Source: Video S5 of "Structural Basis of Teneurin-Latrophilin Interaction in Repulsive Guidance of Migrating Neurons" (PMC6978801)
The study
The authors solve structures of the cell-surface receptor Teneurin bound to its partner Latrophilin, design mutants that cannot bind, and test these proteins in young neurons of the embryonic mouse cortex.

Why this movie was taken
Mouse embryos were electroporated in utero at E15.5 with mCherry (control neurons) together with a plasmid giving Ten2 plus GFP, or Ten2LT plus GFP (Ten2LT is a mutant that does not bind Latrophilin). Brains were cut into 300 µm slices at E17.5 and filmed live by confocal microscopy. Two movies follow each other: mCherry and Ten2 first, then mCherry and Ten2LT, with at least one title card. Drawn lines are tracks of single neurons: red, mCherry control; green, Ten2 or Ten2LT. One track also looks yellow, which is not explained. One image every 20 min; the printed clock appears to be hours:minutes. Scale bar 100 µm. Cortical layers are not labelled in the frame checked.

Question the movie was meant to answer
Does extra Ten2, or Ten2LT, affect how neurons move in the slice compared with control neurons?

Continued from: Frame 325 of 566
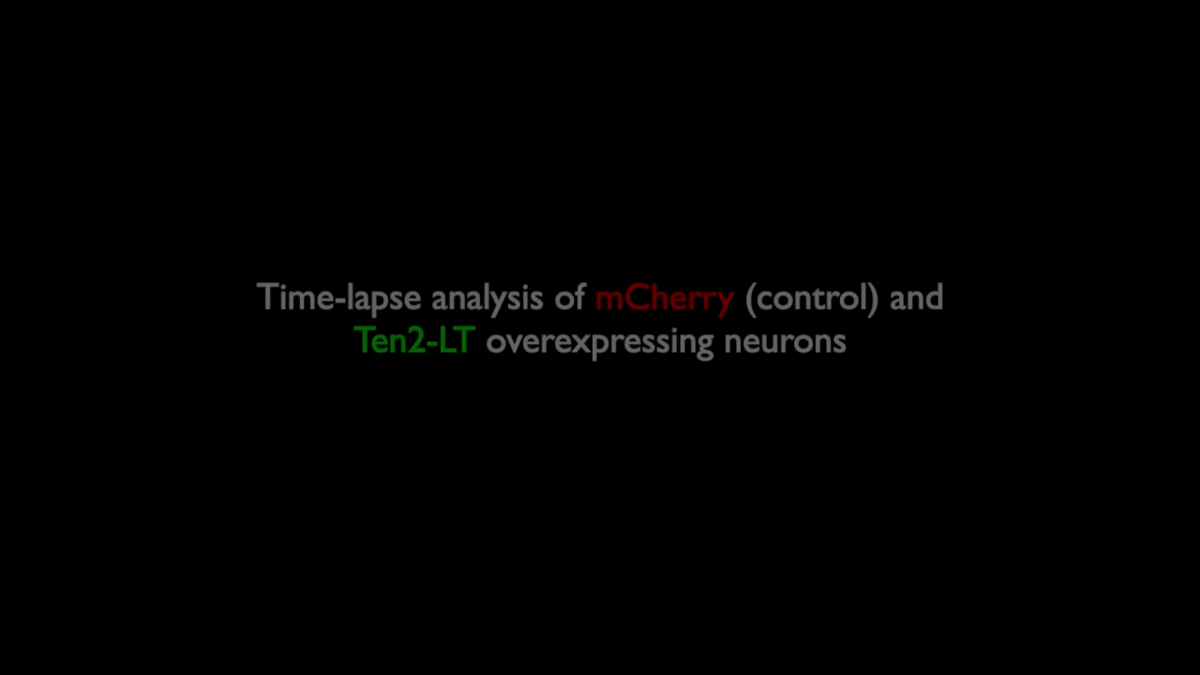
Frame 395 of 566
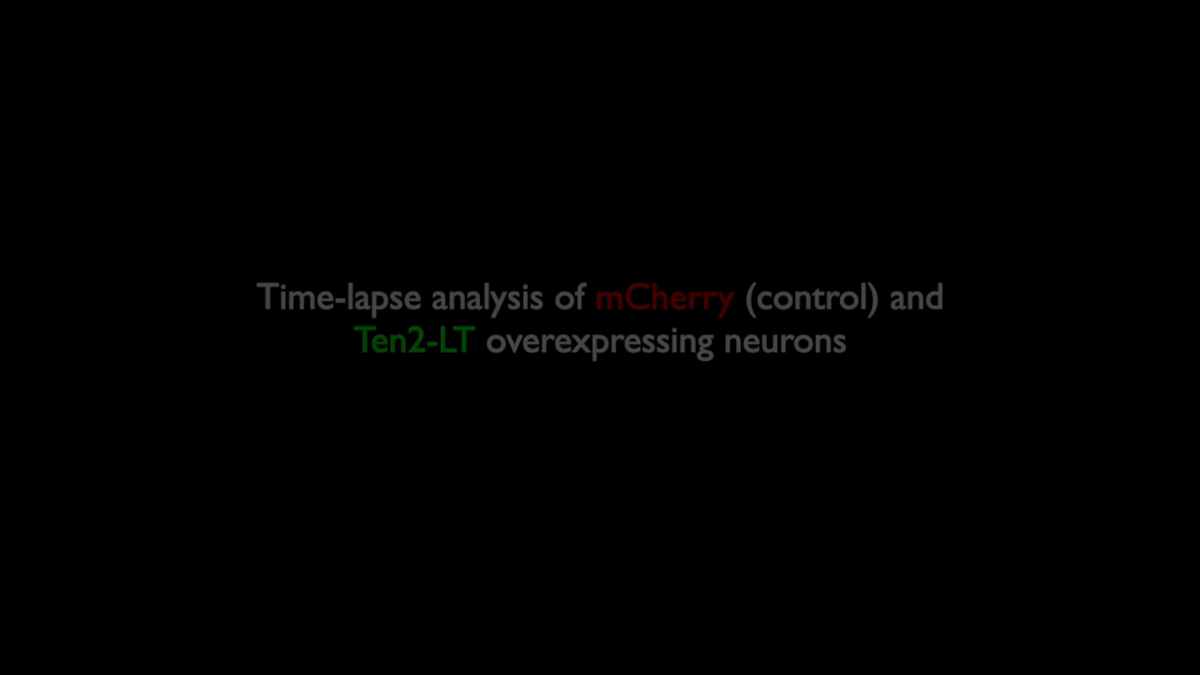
The Ten2LT neurons are still out of view: only the title card brightens and fades, no slice time is shown, and the mutant's effect on migration remains untested.

One property of the receptor matters for reading what comes next. From other work, teneurins form disulfide-linked dimers, so Ten2LT could pair with any Teneurin the neuron already makes. Normal climbing would therefore mean that extra receptor needs its Latrophilin-binding surface to stall cells. Climbing further or faster than neighbouring controls could instead suggest that the mutant is tying up endogenous Teneurin in dimers that bind Latrophilin less well. A partial stall would be harder to assign, since the rest of the protein, including its intracellular domain, may still act. The most informative period should be after about 24 h, when Ten2 neurons began to stall while controls kept climbing; early climbing alone would not show a rescue, because Ten2 neurons managed that too.

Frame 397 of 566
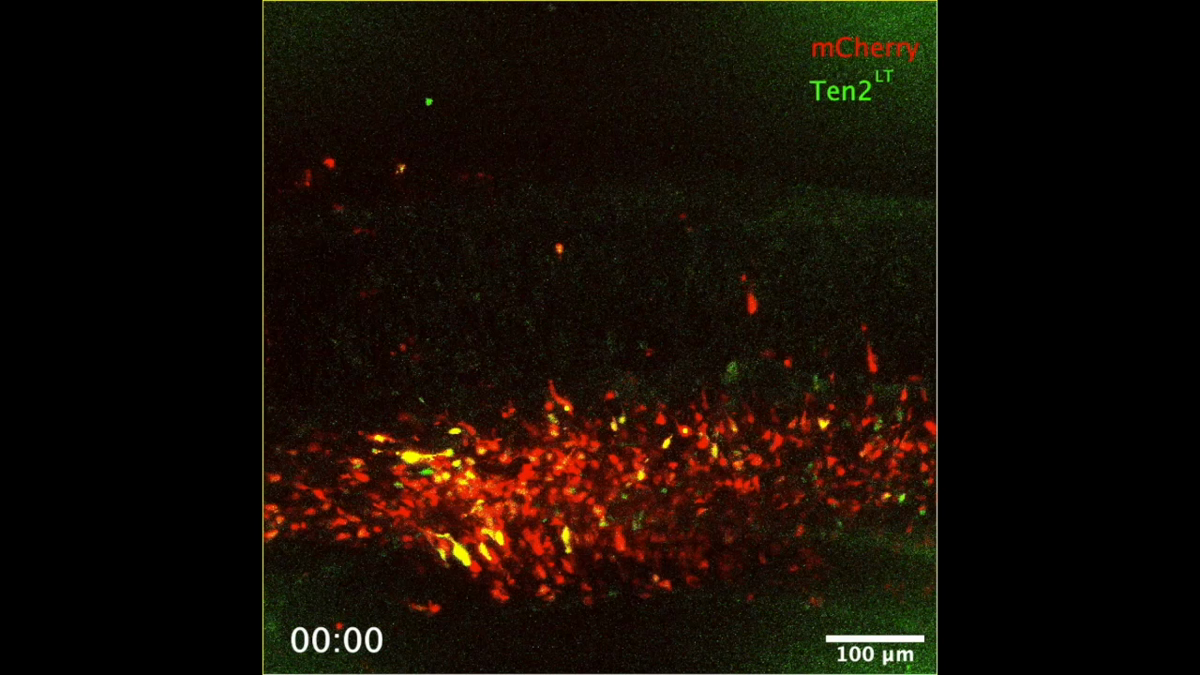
Most labelled neurons in the Ten2LT slice are also starting from a deep band, probably the subventricular and intermediate zone, so the mutant can be tested from a stage broadly like that of the Ten2 slice. This band is denser and thicker, up to about 200 µm, which is another reason to compare Ten2LT neurons with their own controls first.

Double-positive Ten2LT neurons span the band. Some near its deep edge are elongated obliquely, one higher up lies along the band with a long process, and a few already sit near the pial-side margin. They have therefore made processes, but at 00:00 none can be called migrating or stalled.

The clearly bipolar cells ahead of the band, with pia-directed processes, are again mCherry-only. Because this starting pattern recurs with the mutant, it is weak evidence for a Latrophilin-dependent delay in exit; the rarity of GFP-positive cells, or overexpression itself, could explain it. The isolated bright spots higher up are too ambiguous to count as Ten2LT leaders.

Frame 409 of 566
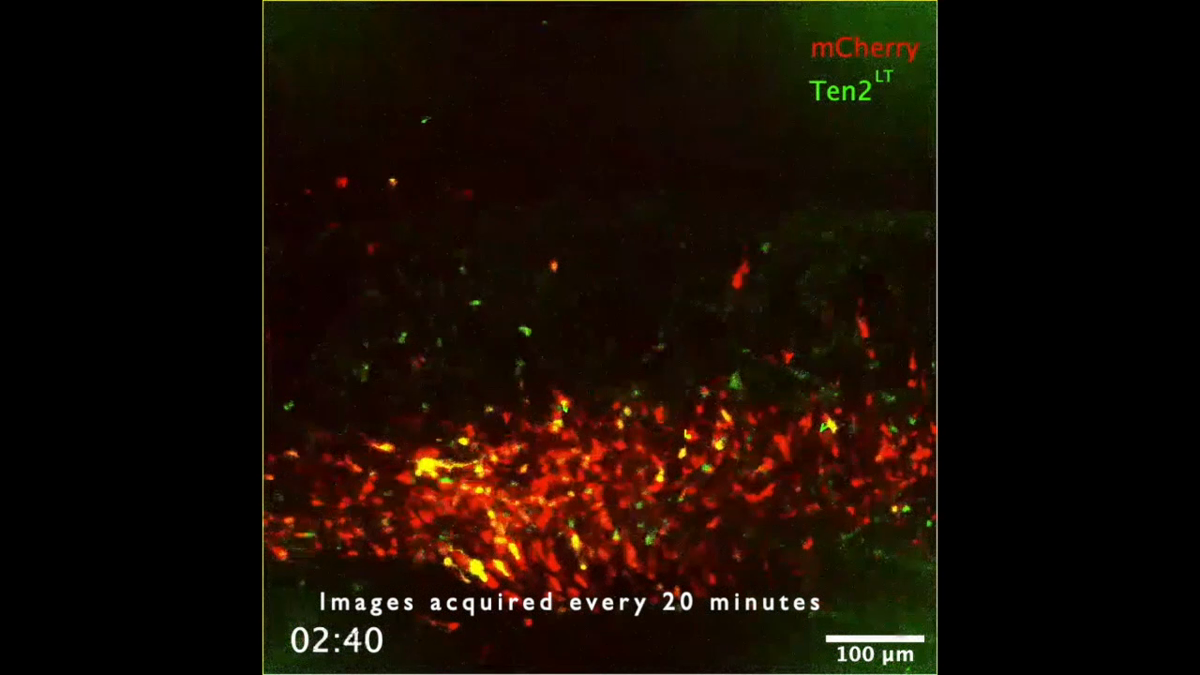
The control leaders are already climbing, while Ten2LT neurons mostly rearrange their processes in the band, so early radial migration works in this slice but the mutant remains untested. Isolated spots nearer the pia and cells at the deep edge shift together about 15 µm away from the pia, suggesting that the slice settles. Measured against those spots, two mCherry leaders gain roughly 45 µm, one with its largest advance between 00:40 and 01:20, consistent with saltatory nuclear movement.

The large Ten2LT neuron lying along the band splays a side branch near 00:40, then withdraws it and ends with one main process still parallel to the band, as expected of multipolar exploration. A deeper one extends a thin process away from the pia, ending in a small swelling, probably a trailing process. Ten2 cells also explored before climbing, so this early delay does not set the mutant apart.

Small GFP-channel spots without mCherry become evident above the band from about 01:20, probably autofluorescent microglia or debris rather than Ten2LT leaders.

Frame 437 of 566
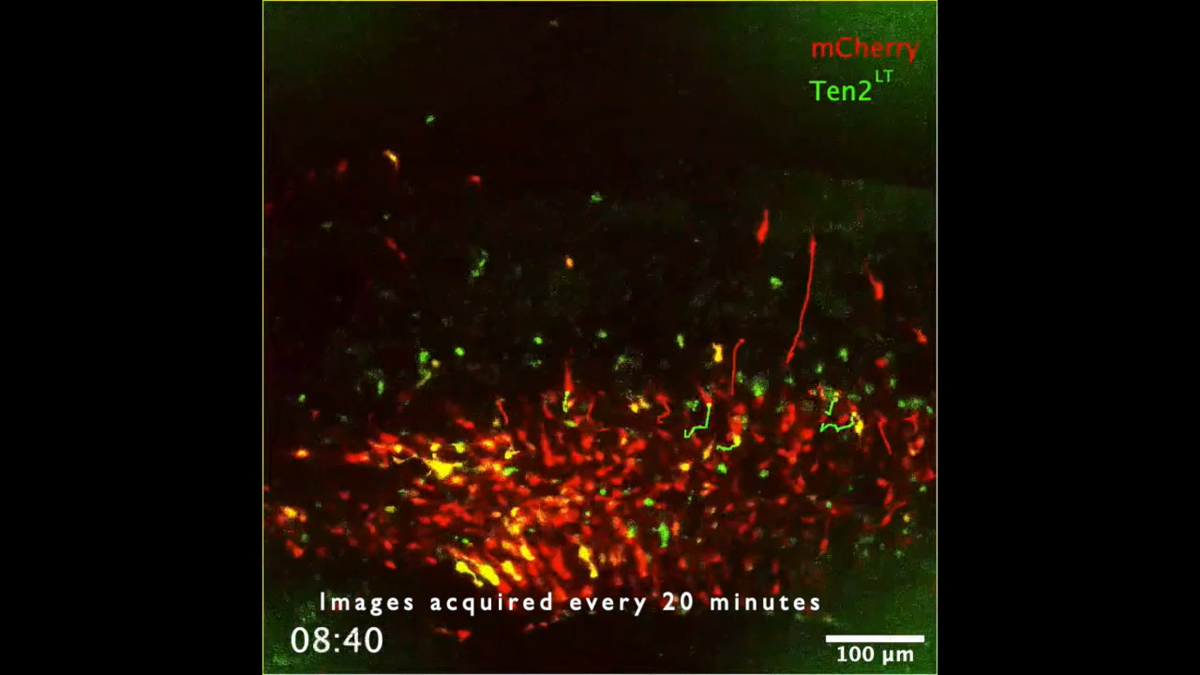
Control neurons are committing to radial climbing, while tracked Ten2LT neurons have only begun to move near the band's pial-side margin. One mCherry neuron, which sat just ahead of the band without climbing until about 03:20, then travels about 130 µm in roughly 5 h, about 25 µm per hour. Another jumps about 40 µm between 06:00 and 07:00 before slowing. The Ten2LT tracks are shorter and more sideways, about 20-40 µm. Roughly 10-15 µm of that sideways movement is shared by neighbouring cells and spots, so the slice has shifted and weak radial guidance need not be inferred. One tracked Ten2LT neuron barely advances for hours, then steps about 25 µm toward the pia by 08:40, so its nuclear-movement machinery works.

An untracked double-positive neuron is ahead of all of these. It leaves the band's margin after about 04:40 and climbs roughly 45 µm by 08:40, the first clear radial gain by a Ten2LT cell.

The large Ten2LT neuron grows a second process opposite its long one, holds both for a time, then ends with several shorter ones, as expected of a multipolar cell testing directions. Ten2 neurons started late too, so rescue remains untested.

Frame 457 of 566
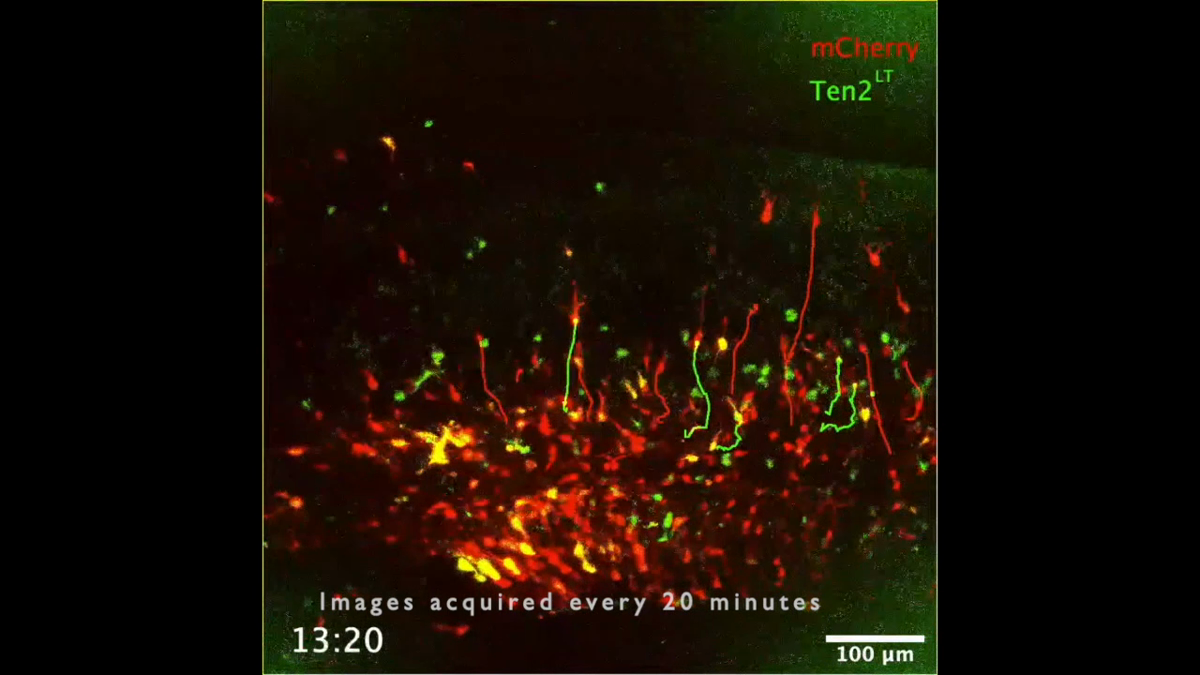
Tracked Ten2LT neurons have now switched from testing directions to radial climbing, alongside controls leaving the same part of the band. One gains roughly 85 µm, a second about 65 µm and three others about 25-35 µm, while several controls gain about 35-75 µm. Upper tissue shifts 10-15 µm toward the pia, so the smaller gains are uncertain. The earlier sideways tracks turn pia-ward, which supports intact guidance.

Climbing remains saltatory: the leading tracked Ten2LT neuron advances over 20 µm per hour until about 12:00, then nearly stops, its short leading process slightly splayed. This could be a normal rest while the process finds new grip. The first control leader also slows, gaining little beyond the tissue shift.

Commitment is still uneven. The untracked double-positive neuron that left the band first gains only about 10 µm more, no more than the tissue shift, and the tracked cells come level with it or pass it. The large Ten2LT neuron swaps its lateral processes for a thick pia-directed trunk with short branches, and its soma shifts about 20 µm toward the pia while still in the band. The bright double-positive cells at the band's deep edge barely move. The mutant therefore permits climbing, but Ten2 did too at this stage, so the test still lies ahead.

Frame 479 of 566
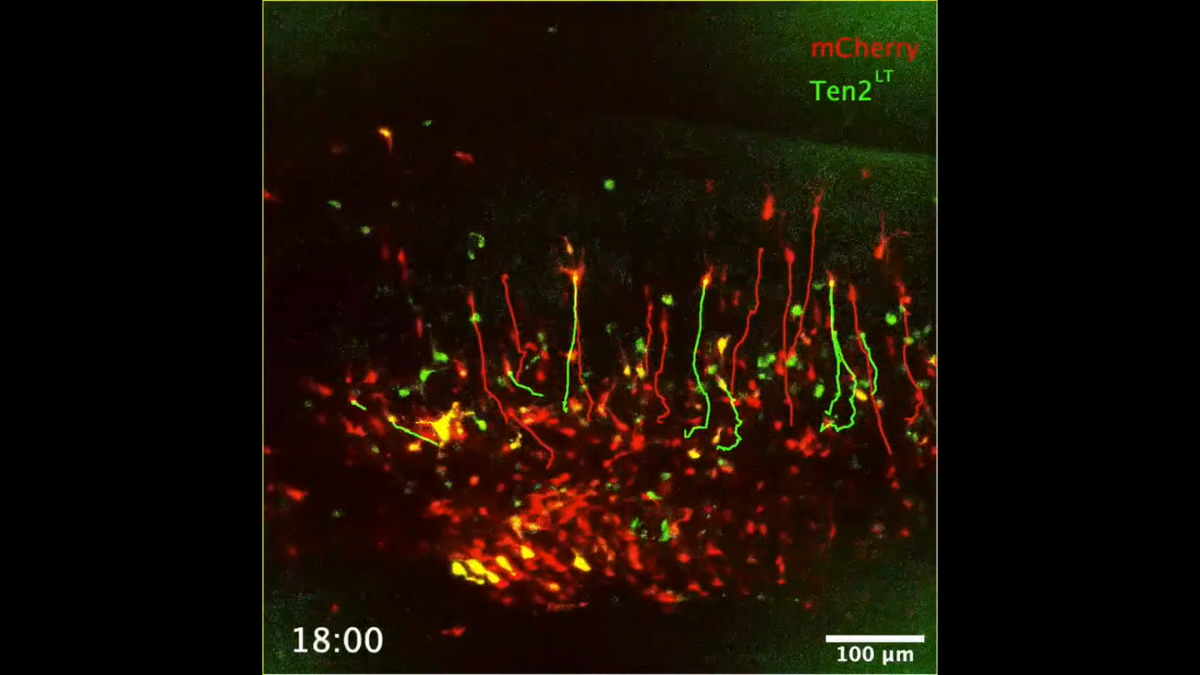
Ten2LT neurons keep pace with most nearby controls, again by saltatory climbing, so the mutant leaves radial guidance and nuclear pulling working. Four tracked before now gain about 45-80 µm toward the pia, against about 40-100 µm for most climbing controls; tissue drift is probably under 10 µm. The paused Ten2LT leader resumes, so its earlier stop was a rest. It pauses again after 16:40, with a splayed leading process; a second jumps about 50 µm by 14:40, then slows. Controls do the same: one jumps nearly 50 µm between 15:40 and 16:40, then rests.

Three Ten2LT leaders now reach a similar depth, and two have slowed there. That could foreshadow a Ten2-like stall, but controls also pause nearby. The untracked double-positive neuron that left the band first stays well below them, no longer climbing since about 10:00, so one mutant cell already stalls low.

The large Ten2LT cell sprouts many processes without leaving the band. The sideways track beside it probably follows a small neighbour emerging along the band, though a swollen process tip cannot be excluded. The rescue test remains open.

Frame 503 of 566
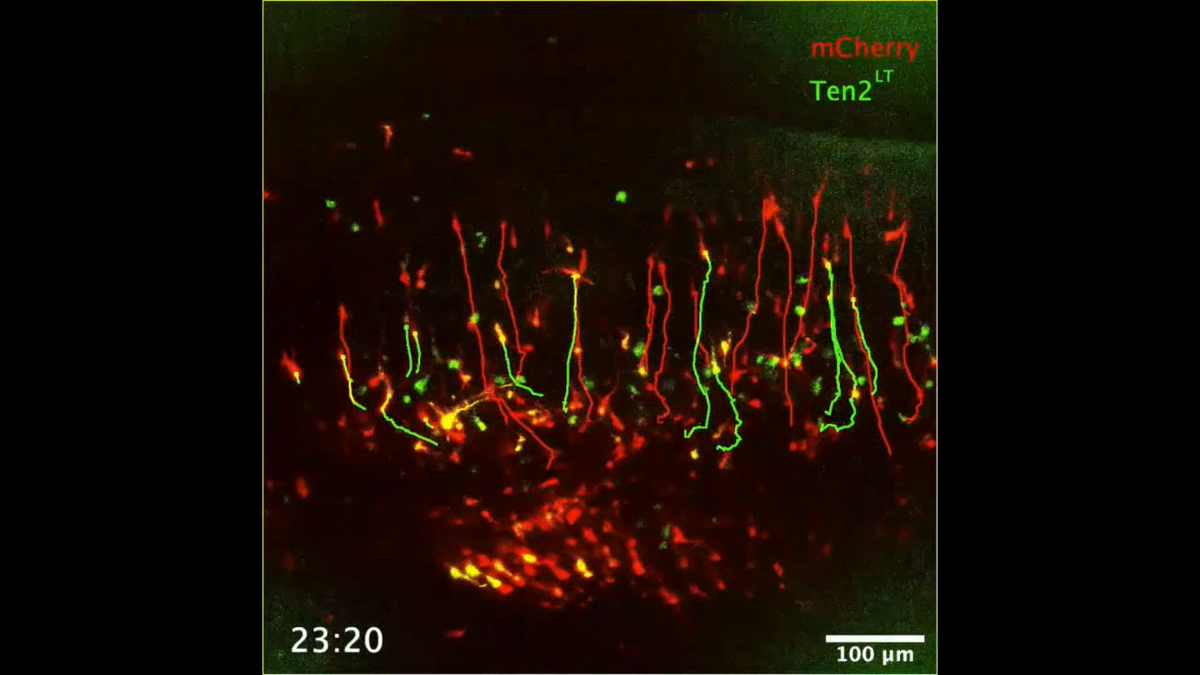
Ten2LT neurons are still climbing, but their leaders begin to lag behind nearby controls, so full rescue cannot be claimed. The three leaders gain about 0, 25 and 20 µm, whereas most climbing controls gain about 40-75 µm, several passing the leaders' depth; tissue drift appears only about 5 µm. The most advanced controls barely move, and others catch up with them, so slowing is not unique to the mutant.

The fully paused Ten2LT leader keeps a splayed leading process whose sideways arm lengthens. An mCherry neuron overlaps it and then begins to pull ahead toward the pia, leaving that arm on the paused cell, so the arm is probably the mutant neuron's own. A control can thus move on from the spot where this Ten2LT cell is held. The untracked double-positive neuron below also stays still.

Other Ten2LT neurons climb about 30-45 µm, and two newly tracked ones gain roughly 50 µm after 21:40, arguing against a general motility block. The sideways track beside the large cell now turns toward the pia, supporting a separate neighbour.

That large cell consolidates its many processes into one dominant oblique process, reaching roughly 80 µm by 21:40, but its soma shifts only about 10 µm, so extension and nuclear movement remain uncoupled.

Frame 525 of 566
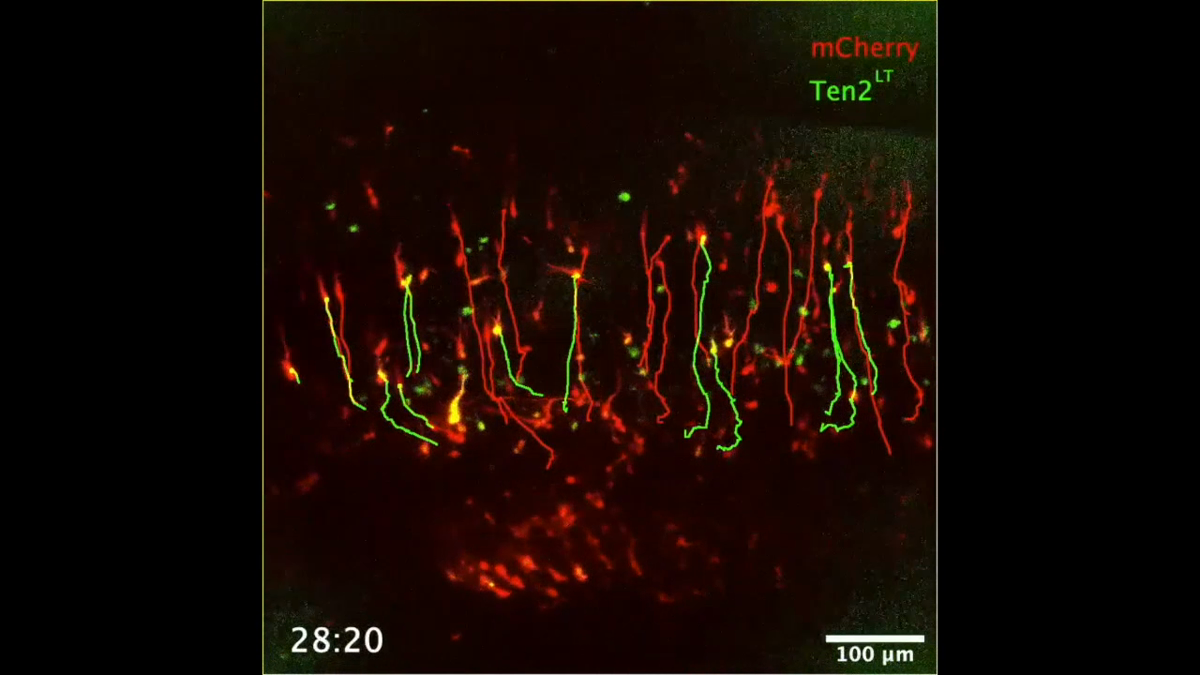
Ten2LT neurons still climb quickly through the lower path, but several now come to rest at a shared depth, so losing Latrophilin binding does not visibly abolish stalling here. Two paired followers gain about 45-55 µm, one jumping almost 30 µm by 24:20, then slow after 26:00 level with the first leader, which has not advanced, and end with their tracks converged on one point. On the far side, another gains about 35 µm and stops beside an equally stationary leader. Trailing controls gain about 30-55 µm, some rising past this depth, and the mCherry neuron that overlapped the first leader moves off toward the pia; control leaders slow 60-85 µm above. Tissue drift is negligible. Teneurin-Teneurin contact, which structural work finds exclusive with Latrophilin binding [PMC13269823], residual function or overexpression could hold these cells, but a shorter pause than in Ten2 remains possible. One Ten2LT leader sits higher and still creeps forward.

The large Ten2LT neuron finally becomes bipolar: it drops its oblique process, resprouts, and by 26:00 keeps one that swings toward the pia as the soma elongates. Its soma rises only about 10 µm, so the polarity switch precedes nuclear movement. The earlier dominant process was therefore transient.

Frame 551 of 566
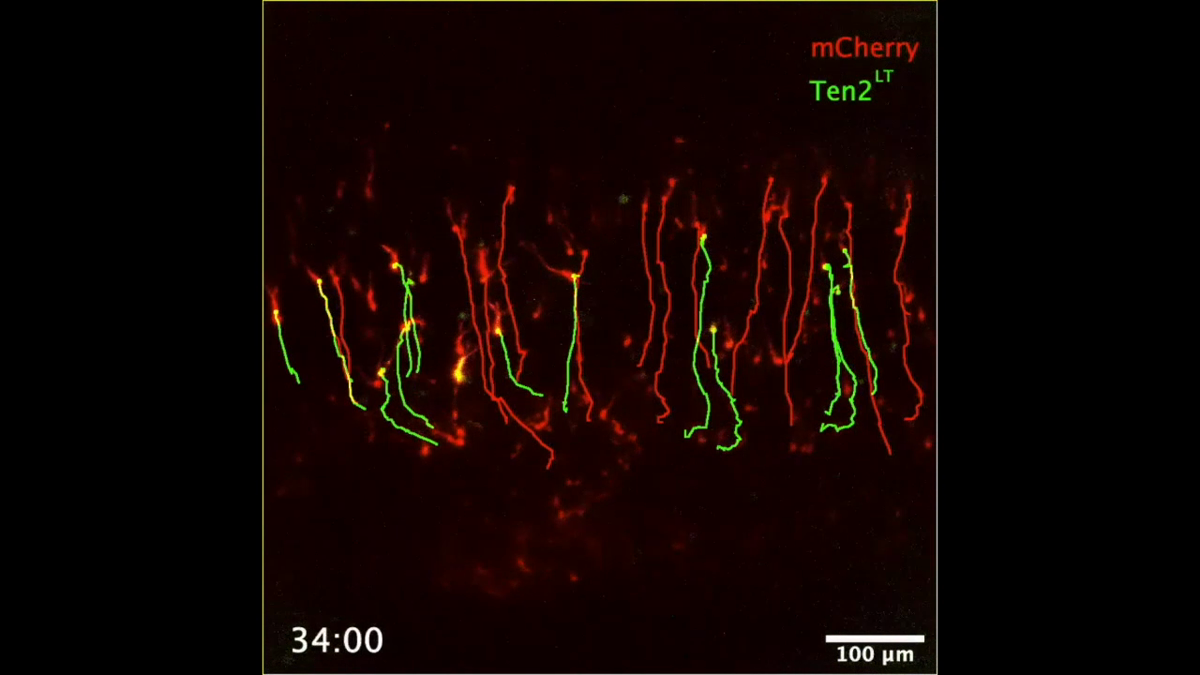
Ten2LT neurons divide further: late climbers still move quickly, while most leaders stay parked behind the leading controls. At the near end, one gains roughly 55-60 µm, fastest between 30:20 and 32:00, and another gains about 60 µm before stopping near 33:20. So the lower path and nuclear pulling still work. Several leaders barely move, though three shift about 15-20 µm, so their hold is incomplete.

Most advanced controls are also nearly still, roughly 60-100 µm above many Ten2LT leaders, probably near their destination; a few continue climbing. The lag therefore persists in part without Latrophilin binding, but looks smaller than the almost 200 µm seen later in the Ten2 slice. Different times and slices prevent calling this rescue.

The large Ten2LT neuron finally completes the switch: its branched leading process precedes a soma advance of about 30 µm, mostly between 31:20 and 33:20, leaving a thin trailing process. Uncoupling was thus temporary. Signal fades throughout, so the dimming deep cells need not have died.

